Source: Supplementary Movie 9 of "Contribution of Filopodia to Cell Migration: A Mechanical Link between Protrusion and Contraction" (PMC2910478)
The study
The authors film living B16F1 mouse melanoma cells expressing fluorescent actin-binding proteins, to relate the behaviour of filopodia to events at the leading edge and to movement of the cell body. They use "filopodia" for all peripheral actin bundles, including microspikes and retraction fibres.

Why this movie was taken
It is one of several used to compare the motion of filopodia with the path of the cell. A single B16F1 cell, transiently transfected with mCherry-T-plastin (an actin cross-linking protein; shown in greyscale), migrates on glass coated with 5 µg/ml laminin. No drug treatment is mentioned. Single panel, widefield fluorescence, 100× oil objective. Images were taken 30 s apart; the file has 21 frames, but no clock is printed, so it is unsure whether every time point is included. No scale bar is visible in the frames supplied.

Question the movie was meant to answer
How, if at all, does the movement of filopodia relate to the direction in which the cell migrates?

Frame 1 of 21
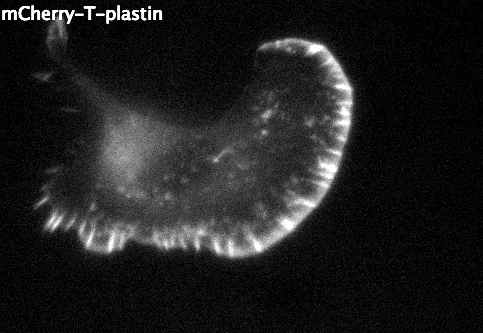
This B16F1 cell is already polarised for migration, with a broad crescent of lamellipodium on one side and its cell body lagging on the other. In such cells, actin filaments generally grow against the front membrane, and adhesions to laminin convert that growth into protrusion while myosin helps bring up the body and detach the rear. T-plastin cross-links actin filaments, so mCherry-T-plastin reports both the lamellipodial meshwork and the denser bundles within it.

Here the reporter lines the convex edge as a continuous band crossed by short, closely spaced bundles. Most barely pass the membrane, so they are microspikes embedded in the lamellipodium rather than free filopodia. Around the flank and toward the rear the band breaks up and the bundles stand out individually, some probably retraction fibres left as the edge withdrew. A thin tail still extends behind the body, whose diffuse signal probably reflects thicker cytoplasm. The internal puncta and short rod may be other actin assemblies, but their identity is uncertain.

The shape predicts advance toward the convex edge, though one frame cannot show movement. The test is whether bundles travel sideways along the edge, and whether that drift matches or precedes the cell's turning.

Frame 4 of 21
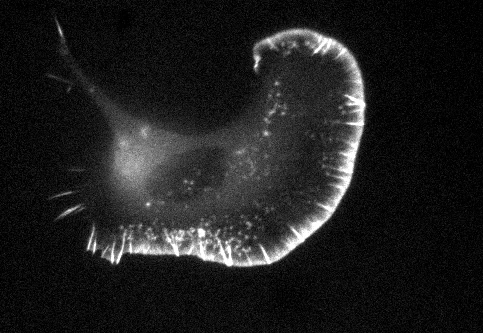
The cell is now advancing as its shape predicted, and it does so by protruding along nearly the whole convex front at once. Actin assembly pushes the far edge and lower flank outward and fills a notch in the flank, straightening it, while the free end of the crescent curls backward. The body already follows almost as far as the edge advances, on an oblique path between the front and the lower flank. The rear flank withdraws, leaving separate T-plastin bundles that are probably retraction fibres, and the tail has narrowed but still reaches about as far back, so its end probably remains attached.

Along the front, recognisable microspikes mostly move outward with the membrane, with little sideways drift so far, although one tilted bundle now meets its neighbour at the tip. On the lower flank, two neighbouring bundles converge into a V, probably because their tips slid together within the growing meshwork. Protrusion and bundle movement therefore occur together here, with no clear sign that bundles lead or steer.

Sharper focus accounts for much of the apparent gain in puncta and bundle definition.

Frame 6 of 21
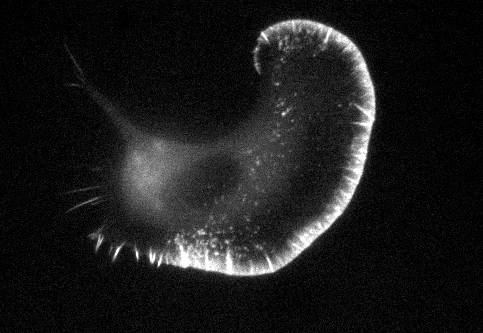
The rear is now more than keeping pace with the front. The tail and its side branch are drawn toward the body, faster in the second step, so the tail's end has probably begun to release, perhaps under myosin-driven tension. The body moves nearly twice as far as the edge it faces, still obliquely toward the lower flank. At the rear of that flank, the continuous T-plastin band is lost, leaving separate bundles. This suggests that the lamellipodial meshwork disassembles around more stable bundles, turning microspikes into structures resembling retraction fibres.

Sideways drift is now visible. On the front, one microspike's tip slides steadily along the advancing membrane toward a nearly stationary neighbour, making a V. The flank's earlier V has closed into one bundle, supporting fusion by convergence. Between these sites, distinct microspikes give way to a broader, more even T-plastin band, probably because their filaments rejoin the meshwork, although focus may contribute. Neighbouring bundles therefore behave differently within one protruding edge. The body and the drifting tip share a component toward the lower flank, but the body's heading has hardly changed since the previous interval, so no turn yet follows the drift.

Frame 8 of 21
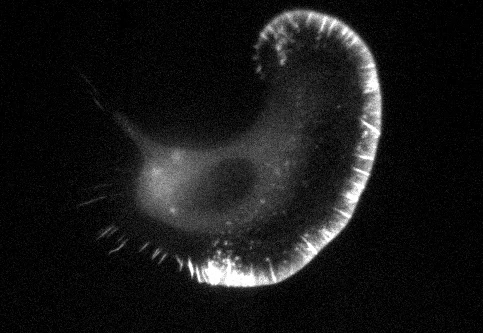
The cell body is now catching up with the front, and its heading begins to swing. It moves farther than the facing membrane advances, still with a component toward the lower flank, but its path has turned by roughly 20° toward straight ahead, while the crescent's two ends keep expanding. The tail shortens and thins as its base follows the body, consistent with contraction and gradual detachment. On the flank, the rear limit of the T-plastin meshwork shifts forward. Bundles left behind it stay near their old positions with a slight inward shift, supporting conversion of microspikes into retraction fibres. Just ahead, separate bundles crowd into a dense patch, probably by convergence, although new assembly or T-plastin recruitment could add signal.

The front's V has become one bundle, whose tip keeps sliding toward the lower flank about twice as far as the edge moves outward. Nearby, another bundle hardly drifts. Distinct microspikes reappear in the previously even band, so that loss was either reversible or partly focus, which also complicates the fading of internal puncta. The drift continues undiminished while the body turns away from its direction, so the two do not change together.

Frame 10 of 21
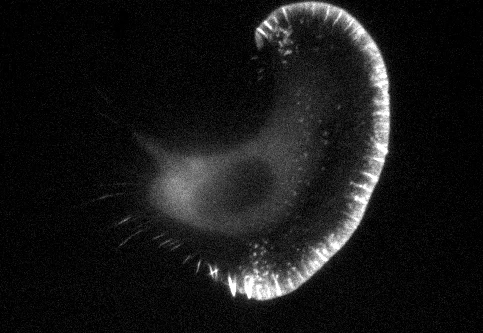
The cell is now moving as a whole by building actin at the front and dismantling it at both ends of the crescent. The body again advances farther than the facing membrane, and the tail shortens and becomes barely detectable, so detachment probably continues, though overall dimming contributes. On the lower flank, the dense T-plastin patch opens into separate thick bundles as the meshwork's rear limit moves forward, so that crowding was transient. Two newly exposed bundles form a crossed pair that stays nearly still, while older retraction fibres shift inward with the body, probably because their adhesions weaken under tension. The crescent's free end likewise loses its trailing band and leaves faint fragments as its outer edge protrudes.

On the front, one tilted bundle's tip slides steadily toward the lower flank, closing on a neighbour that, like those beyond it, mostly moves outward. Drift is thus local to particular bundles, while the body keeps heading mainly forward, which argues against simple steering by any one bundle.

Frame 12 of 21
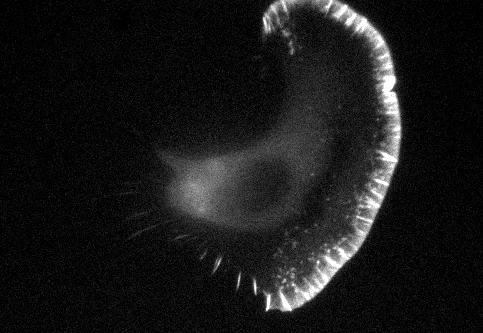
The cell now moves straight forward: its body, about half as far again as the facing edge advances, has lost the sideways component toward the lower flank that it had earlier, and the tail base follows. On the lower flank, the T-plastin meshwork's rear limit moves forward past the two thick bundles seen earlier, leaving them isolated but shifted only slightly, again consistent with microspikes becoming retraction fibres. Two more bundles now mark the meshwork's end, where the margin dips between their tips, probably because membrane under tension is held up at the bundles. The crossed pair collapses into one bundle and moves inward, so its apparent anchorage was temporary.

On the front, the tilted bundle's tip reaches its neighbour, forming another V as the membrane advances. Elsewhere along this edge, T-plastin concentrates beside a small notch that deepens; bundle crowding or locally slowed protrusion could explain it. The body's heading has thus swung gradually away from the side toward which the tilted bundle drifts, supporting local bundle dynamics within an advancing edge rather than steering.

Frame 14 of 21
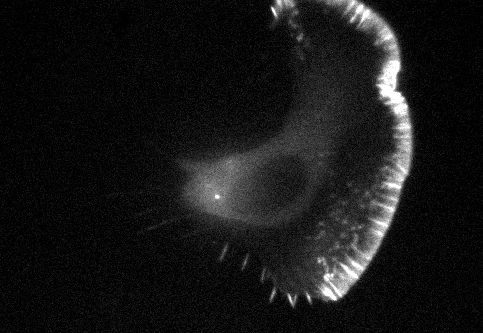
The cell is still driving straight forward, but its protrusive zone is shrinking at the lower flank and stalling at one point in front. On the flank, the T-plastin meshwork's rear limit jumps forward, faster than before, stranding a new row of bundles, one a small V. These stay almost in place while older ones slide inward, so anchorage is probably strongest just after exposure and then weakens under tension. Puncta and short chains lie behind the remaining flank band, perhaps actin remnants of disassembling meshwork. A single bright T-plastin spot also appears abruptly in the thick cytoplasm behind the nucleus and persists as the body moves; it could be a compact actin assembly or an aggregate of the fusion protein.

The front notch deepens because its membrane barely advances while both sides protrude. T-plastin thickens inward there, favouring locally slowed protrusion with filaments accumulating behind it, though crowded bundles or a membrane fold remain possible.

The front's V closes into one bundle, which fades as its tip and a small corner in the edge slide toward the lower flank. Neighbours move straight outward, and the body advances slightly more than the edge without following that drift, further evidence against steering by single bundles.

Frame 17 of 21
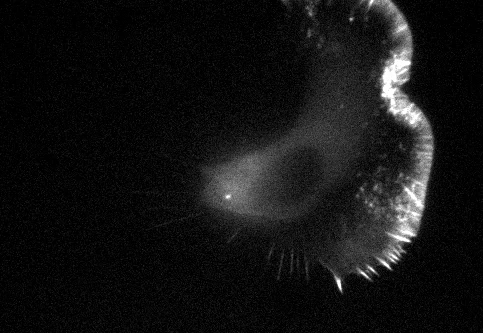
The cell now concentrates protrusion in the sector between the notch and the lower flank, where the front advances farthest, while the T-plastin band retreats sharply along that flank. Its withdrawal exposes a row of bright bundles with the margin scalloped between them. At the former flank corner, three parallel bundles converge into one spike whose tip hardly moves, with the margin drawn to it, so bundles can also merge after losing their meshwork, probably under membrane tension on a shared anchor. Older fibres lengthen and thin as their tips slide inward, consistent with slipping adhesions.

The notch barely advances and collects dense, disordered T-plastin, which strengthens the case for stalled protrusion over simple bundle crowding.

The front's tilted bundle meets its next neighbour in another V, then emerges as a single bright bundle that keeps sliding toward the lower flank. Its recovery may therefore come from fusion with that neighbour rather than from renewed growth alone. Meanwhile the body moves forward, and the nucleus shifts slightly away from that flank. Bundle drift and body movement therefore diverge here, although the nuclear shift could be internal repositioning.

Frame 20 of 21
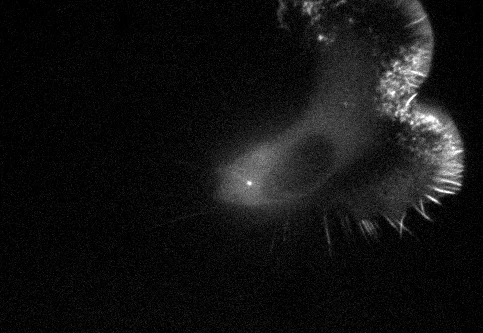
The cell is now veering away from its lower flank as it advances. The body and nucleus both shift that way, so the earlier nuclear shift was probably not just internal repositioning. Both sides of the notch protrude, the lower lobe farthest: its edge advances about twice as far as the body, so the front now outruns the rear. The flank keeps losing its T-plastin meshwork. This probably lets protrusion elsewhere, plus retraction of the flank, redirect the cell.

The front's tilted bundle slides to the flank corner and then joins the row being left behind. Its drift therefore runs toward the side the cell is abandoning, strong evidence against steering by that bundle. Exposed bundles cross or form Vs and are drawn inward; the merged spike slips too, most quickly midway, so its anchorage was temporary.

The notch deepens and its mouth narrows as the lobes outgrow it, and its dense T-plastin loosens into a broad network of puncta and short bundles, suggesting meshwork remodelling. The bright curved bundle at its mouth could be compressed filaments or a membrane fold.

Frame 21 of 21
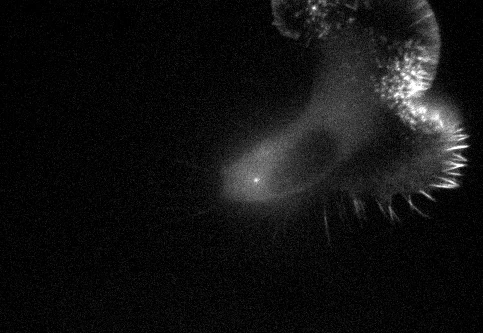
The cell keeps veering away from its lower flank, and the lower lobe that had led the advance now loses its lamellipodium too. In one step, the T-plastin meshwork's rear limit jumps around the lobe's tip toward the notch, exposing a row of bright bundles with the margin scalloped between them. Nearest the notch their tips lie slightly beyond the former edge, but toward the flank they lie at it or inside it, so the lobe's rapid advance has all but stopped as its meshwork disassembles. Several tips pair into Vs, while older flank fibres slide inward as before.

Protrusion persists on the upper lobe, the lobe's remaining band beside the notch and the crescent's free end. That band's hazy edge may be lifting from the glass. The notch's curved bundle disappears, favouring a transient bundle or fold.

The body and nucleus advance away from the exposed row. Across the movie, bundles drift, merge and are left behind where protrusion ends. In this cell, their movement fits the retreat of the lamellipodium better than steering, although observation alone cannot establish cause.

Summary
This B16F1 cell moves by assembling actin along a convex lamellipodium while its body and rear follow, probably pulled up by myosin. Times assume that every 30-s image is present. From 0 to 2.5 min (frames 1–6) nearly the whole front protrudes, the tail begins to withdraw and the body heads obliquely toward the lower flank. From 1.5 to 5.5 min (frames 4–12) the body gains on the front, while the T-plastin meshwork retreats along that flank. Bundles that were embedded microspikes stay behind there and probably become retraction fibres. They hold nearly still at first, then slide inward as their anchorage weakens.

From about 4.5–5.5 min (frames 10–12) one point on the front stalls and becomes a notch filled with dense T-plastin. By 8 min (frame 17) protrusion is strongest between notch and flank, yet the flank itself has lost its lamellipodium. The body's heading swings gradually, through straight ahead at about 5 min, to clearly away from that flank from 8 min onward. In the last step the lower lobe also loses most of its meshwork, exposing a row of bundles, and its advance nearly stops.

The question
The movie answers partly. Some front bundles drift sideways toward the lower flank while neighbours simply move outward (frames 4–14). The body's path at first shares that direction, but turns through roughly 75–80° away from it (frames 4–6 to 17–21) while one tilted bundle keeps drifting the same way. That bundle fuses with neighbours on its path, slides to the flank corner and joins the bundles being abandoned (frames 17–20). Drift therefore does not predict the turn. The closer relation is positional: rows of exposed bundles mark the side where protrusion has ended, which begins by frame 6, and the cell turns away from them (frames 12, 17, 21). This is one unperturbed cell, part of whose crescent leaves view, so cause and generality remain open.

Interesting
First, the drifting front bundle is tilted, with its tip leading toward the lower flank. A tilted bundle growing at its tip while the meshwork flows backward would slide sideways along the membrane without being transported; in fibroblasts, drift speed roughly followed retrograde flow times the tangent of the tilt (PMC7296148). I am moderately confident that this applies here. Tracking angle, drift and edge speed for many bundles, with photobleached marks to separate growth from transport, would test it.

Second, the lower lobe loses its meshwork abruptly between frames 20 and 21, while the bundles keep T-plastin. Branched actin may collapse faster than cross-linked bundles. I am confident of the loss, less of its mechanism. Co-imaging Arp2/3, fascin and a general actin marker, or acutely inhibiting Arp2/3, could separate actin loss from T-plastin redistribution.

Third, the notch gathers disordered T-plastin while both sides protrude (frames 12–17), then loosens into puncta (frames 18–21). It could be stalled actin growth or a membrane fold; confidence is low. Membrane labelling with TIRF or confocal imaging, plus adhesion markers, would distinguish them.

